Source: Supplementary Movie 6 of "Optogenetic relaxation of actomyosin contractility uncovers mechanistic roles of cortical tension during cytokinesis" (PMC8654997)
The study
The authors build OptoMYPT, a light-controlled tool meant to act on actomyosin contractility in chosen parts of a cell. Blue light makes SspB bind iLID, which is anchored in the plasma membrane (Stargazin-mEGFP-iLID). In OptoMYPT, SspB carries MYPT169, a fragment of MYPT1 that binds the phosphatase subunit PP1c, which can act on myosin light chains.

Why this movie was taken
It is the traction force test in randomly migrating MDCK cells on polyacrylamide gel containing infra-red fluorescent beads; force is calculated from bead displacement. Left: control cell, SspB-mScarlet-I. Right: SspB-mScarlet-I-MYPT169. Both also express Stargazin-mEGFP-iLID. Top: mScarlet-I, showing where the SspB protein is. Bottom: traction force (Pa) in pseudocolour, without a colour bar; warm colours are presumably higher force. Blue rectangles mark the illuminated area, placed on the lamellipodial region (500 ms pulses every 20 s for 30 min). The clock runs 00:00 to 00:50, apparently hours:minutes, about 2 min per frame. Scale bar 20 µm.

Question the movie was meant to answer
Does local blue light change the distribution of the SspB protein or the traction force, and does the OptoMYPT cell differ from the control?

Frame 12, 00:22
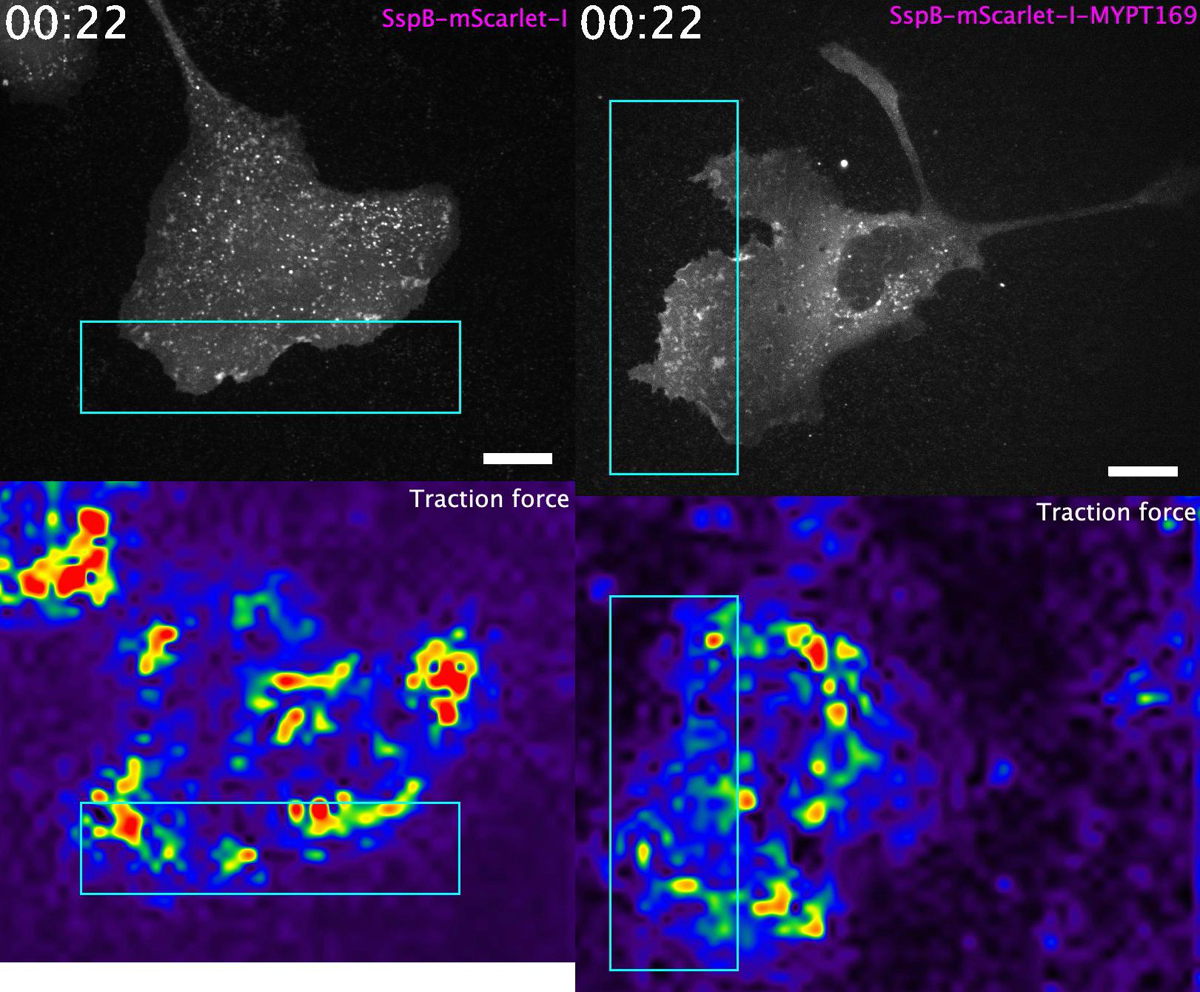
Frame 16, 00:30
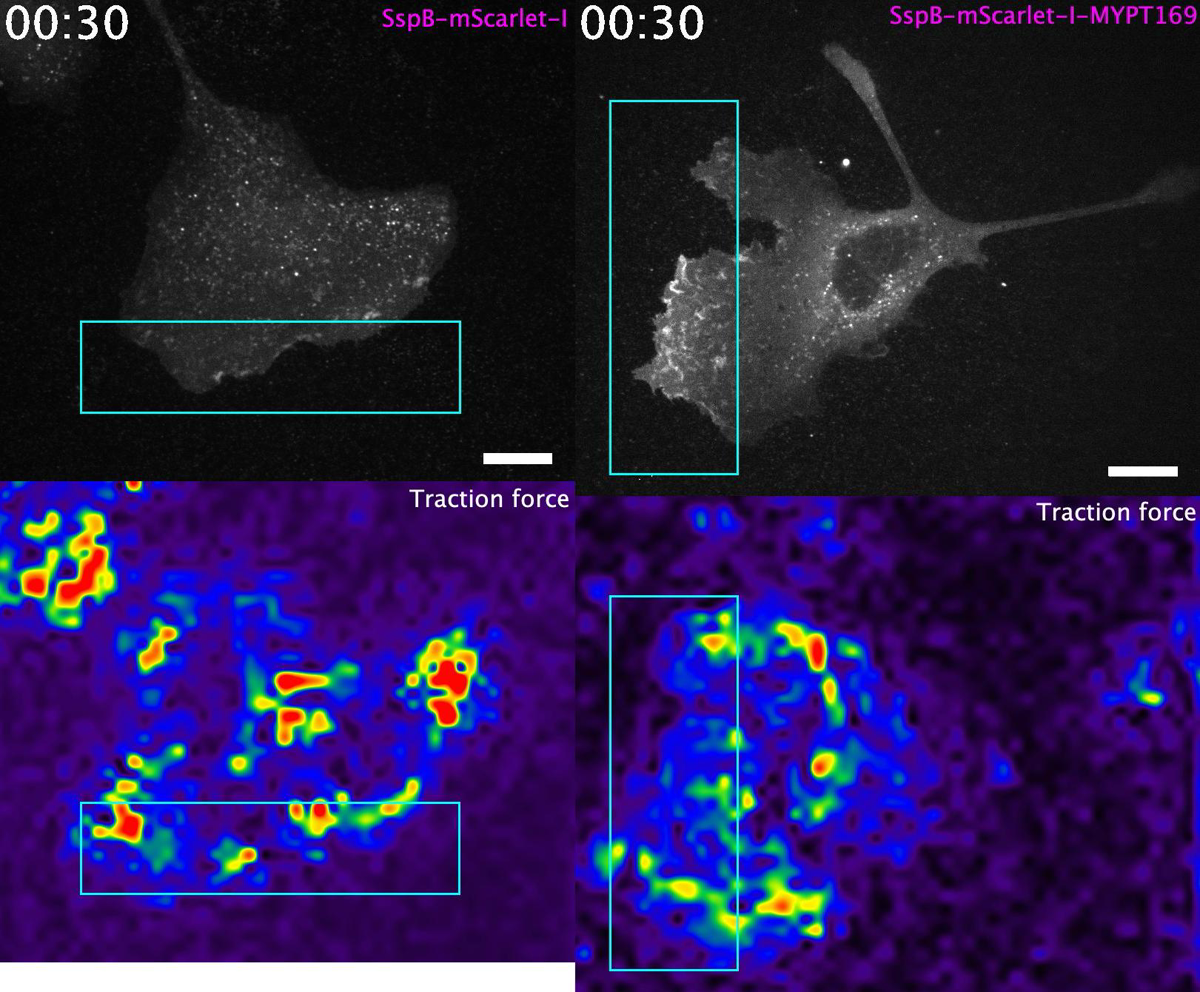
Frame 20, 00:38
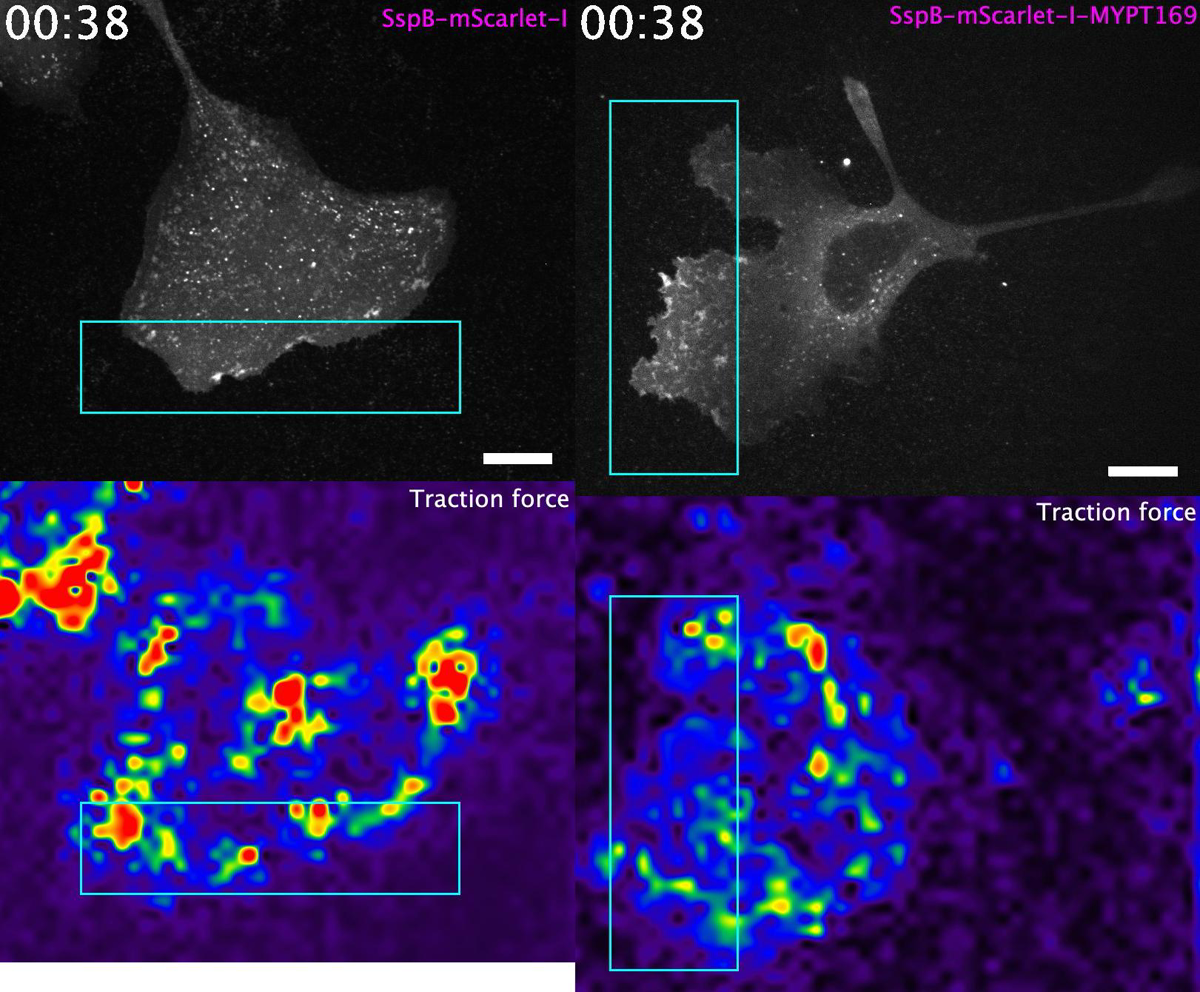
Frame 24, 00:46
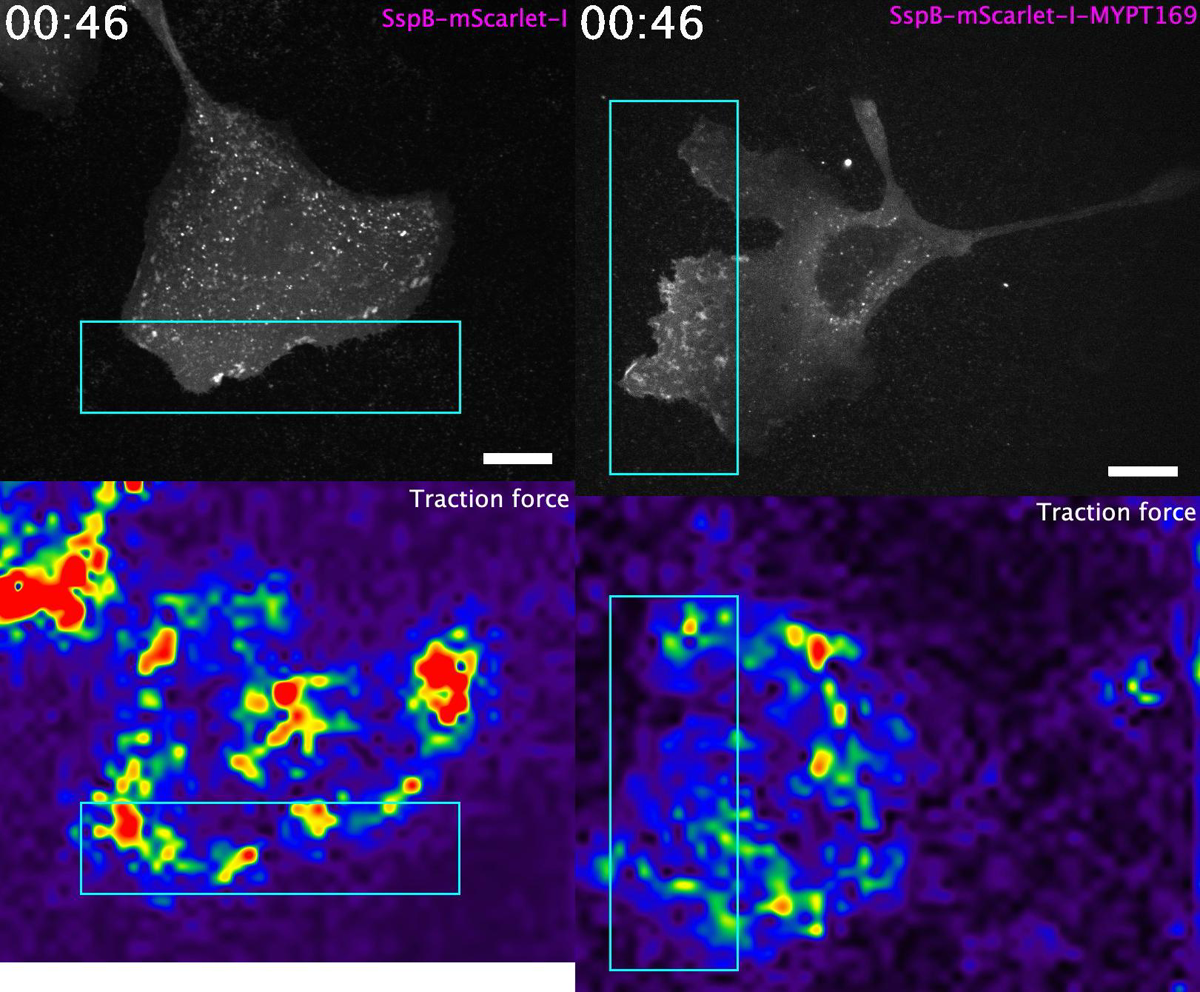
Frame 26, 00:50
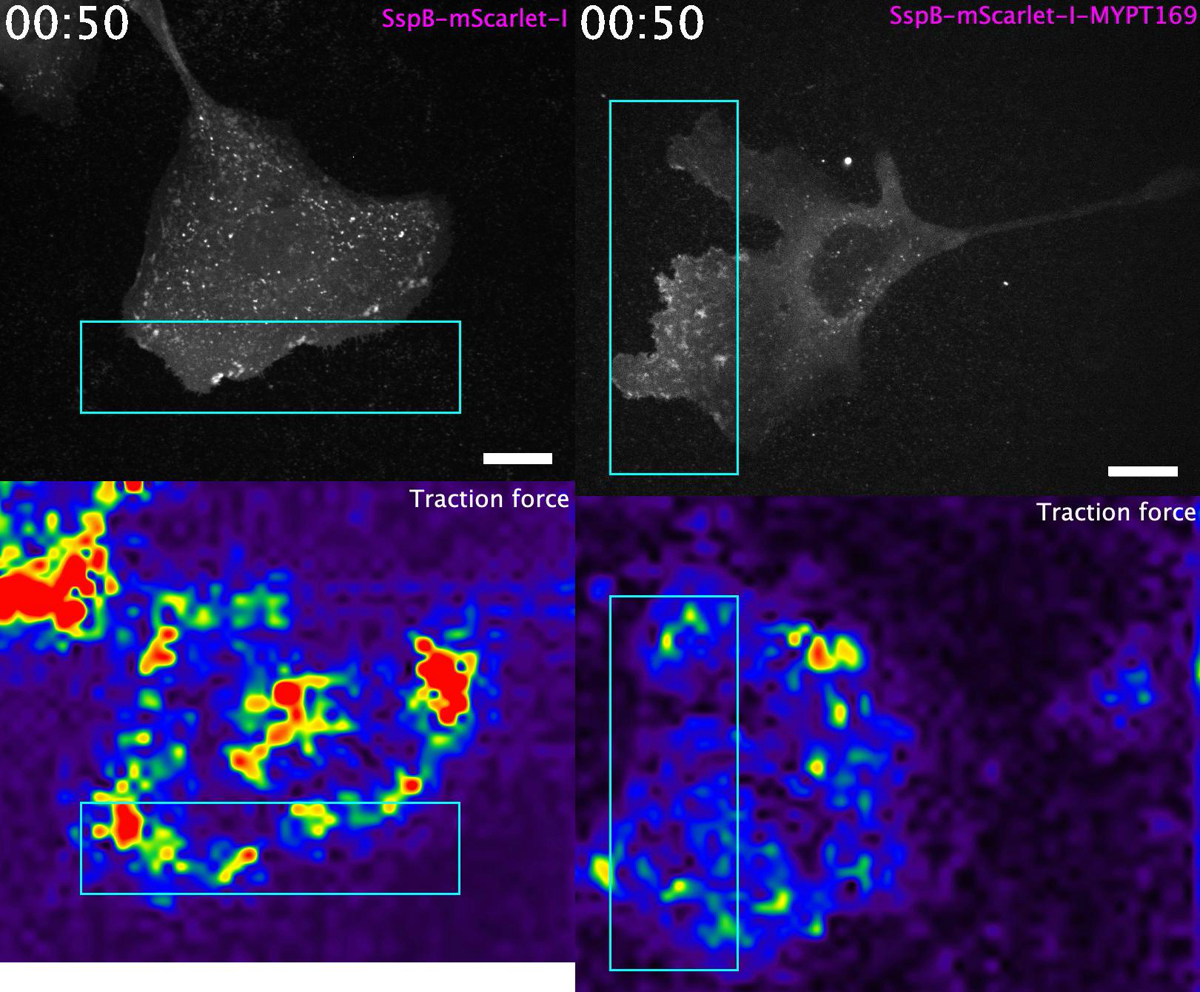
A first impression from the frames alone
A coarse, patchy membrane texture builds up in the lit OptoMYPT lamella and stops near the box edge. Seen: after the initial, fairly smooth recruitment, MYPT169 gathers into a network of patches and short ridges filling the lit lamella. The neighbouring unlit lamella stays smooth, and the lit control shows no comparable network. Inference: loss of cortical tension may let the dorsal membrane wrinkle into folds, or MYPT169 with PP1c may bind a clustered cortical target such as myosin. Either would make the texture a local readout of the tool that is sharper than the traction change.

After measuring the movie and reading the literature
Lit membrane patches partly predate the light
When light pulls the relaxing protein onto one side of a cell, a patchy surface pattern stands out there, but in the one cell tested part of that pattern was already faintly present before the light, and whether the tool also strengthens it is unresolved.

What cannot be tested comes first: no neutral membrane marker is shown for this cell, and there is one OptoMYPT and one control cell. Cause therefore stays open.

The texture is real. In the lit OptoMYPT lamella, patches and short ridges of MYPT169 strengthen (fine-texture SD 5.4 at frame 6, 14.7 at frame 16) while the adjacent unlit strip falls from 6.5 to 3.7. Consecutive frames share the pattern (r 0.73-0.89), it fades at the box edge, and pixels are not saturated.

The description of a smooth start is wrong. Relative contrast was already 0.16-0.185 in the dark. In 1 of 1 cell the last dark frame predicts the lit pattern: r 0.67 at frame 7 and 0.50 at frame 26, against nulls of at most 0.24. Light onset brings no faster change than the dark period (4-frame-lag r 0.60-0.66 across onset; 0.55 and 0.68 in the dark). Part of the pattern is therefore pre-existing, with recruitment making it visible.

Other measurements oppose a pure visibility account. Contrast dips to 0.151 at frame 10 and climbs to 0.247 at frame 26. Texture above the scaled dark baseline, per recruited signal, roughly doubles, whatever cytosol factor from 0.4 to 0.7 I use. The lit control tip shows no comparable rise, and its dark pattern is only weakly kept (0.40 falling to 0.19-0.30). That control dims threefold and recovers, so it is weak evidence. Longer persistence of patches is not specific to OptoMYPT, because it also rises in the lit control.

Movie 3, one cell, adds F-actin. In-box MYPT169 ridges match Lifeact ridges (mean r 0.27, background 0.04). These cross the box border, and in-box Lifeact contrast does not rise with light. Limits are one dark frame, some correlation outside the box, and a late actin cluster inside it. Movie 1 shows moderate dark-to-light pattern memory (0.48 falling to 0.24) and a near doubling of texture under global light. Movies 2, 4 and 5 cannot test this.

I infer actin-rich membrane relief, lit up by recruitment (0.6 as the larger part), perhaps strengthened later (0.45). Tension loss is a possible cause, since blebbistatin produces ruffles; myosin binding is untested. The texture is not established as a readout of relaxation.

Fig. 3c shows the cell without comment; text and supplements do not discuss the texture. PMC11217499 gives the governing principle. The local strengthening is the only possible novelty, at 0.3; dividing by the Stargazin-mEGFP signal would decide it.

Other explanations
1. Loss of cortical tension creates or strengthens folds. For: late contrast rise in the lit OptoMYPT lamella and not in the one control tip; blebbistatin turns lamellipodia into ruffles (PMC3396643). Against: pattern predates light; Movie 3 actin ridges are not box-limited and do not grow with light. As main cause 0.2; as part of the late rise 0.3.
2. MYPT169/PP1c binds a clustered cortical target such as myosin. For: MYPT169 ridges match F-actin in Movie 3. Against: actin-rich membrane ridges explain the same match. Untested. 0.1.
3. iLID/SspB condensation or vesicles. For: CRY2-MYPT38 formed puncta in the source. Against: different dimerizer and fragment; ridge shapes; predates light. 0.05.
4. Focus or imaging artefact. For: brightness already changes in the dark frames, and the control drifts. Against: adjacent-frame r 0.73-0.89, no saturation. 0.05 as main cause; it may contribute to the late rise.

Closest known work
Nearest: PMC11217499 (opened): uneven membrane amount makes randomly distributed proteins look clustered, corrected with a membrane marker. Same principle; differs in method (single-molecule localisation) and has no optogenetic recruitment. PMC3396643 (opened): blebbistatin causes ruffles, on the whole dorsal surface at the higher dose; global drug and fixed-cell EM. PMC7443568 (listing only): topography changes membrane amount in the focal volume. Source PMC8654997 (opened). Left as new: only the possible local, light-driven strengthening of existing relief, seen in 1 cell and without a matched control.

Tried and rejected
Dropped: my earlier claim that amplitude stays a constant fraction of recruited signal; it holds only without baseline subtraction and in the middle frames. First mask leaked through the box outline, so lower-lobe and fixed windows were used. Control mask failed in a check, redone in checks. First Movie 3 registration hit its search limit, redone in a check. Movie 2 lit areas saturate. Persistence without a null was replaced by checks.

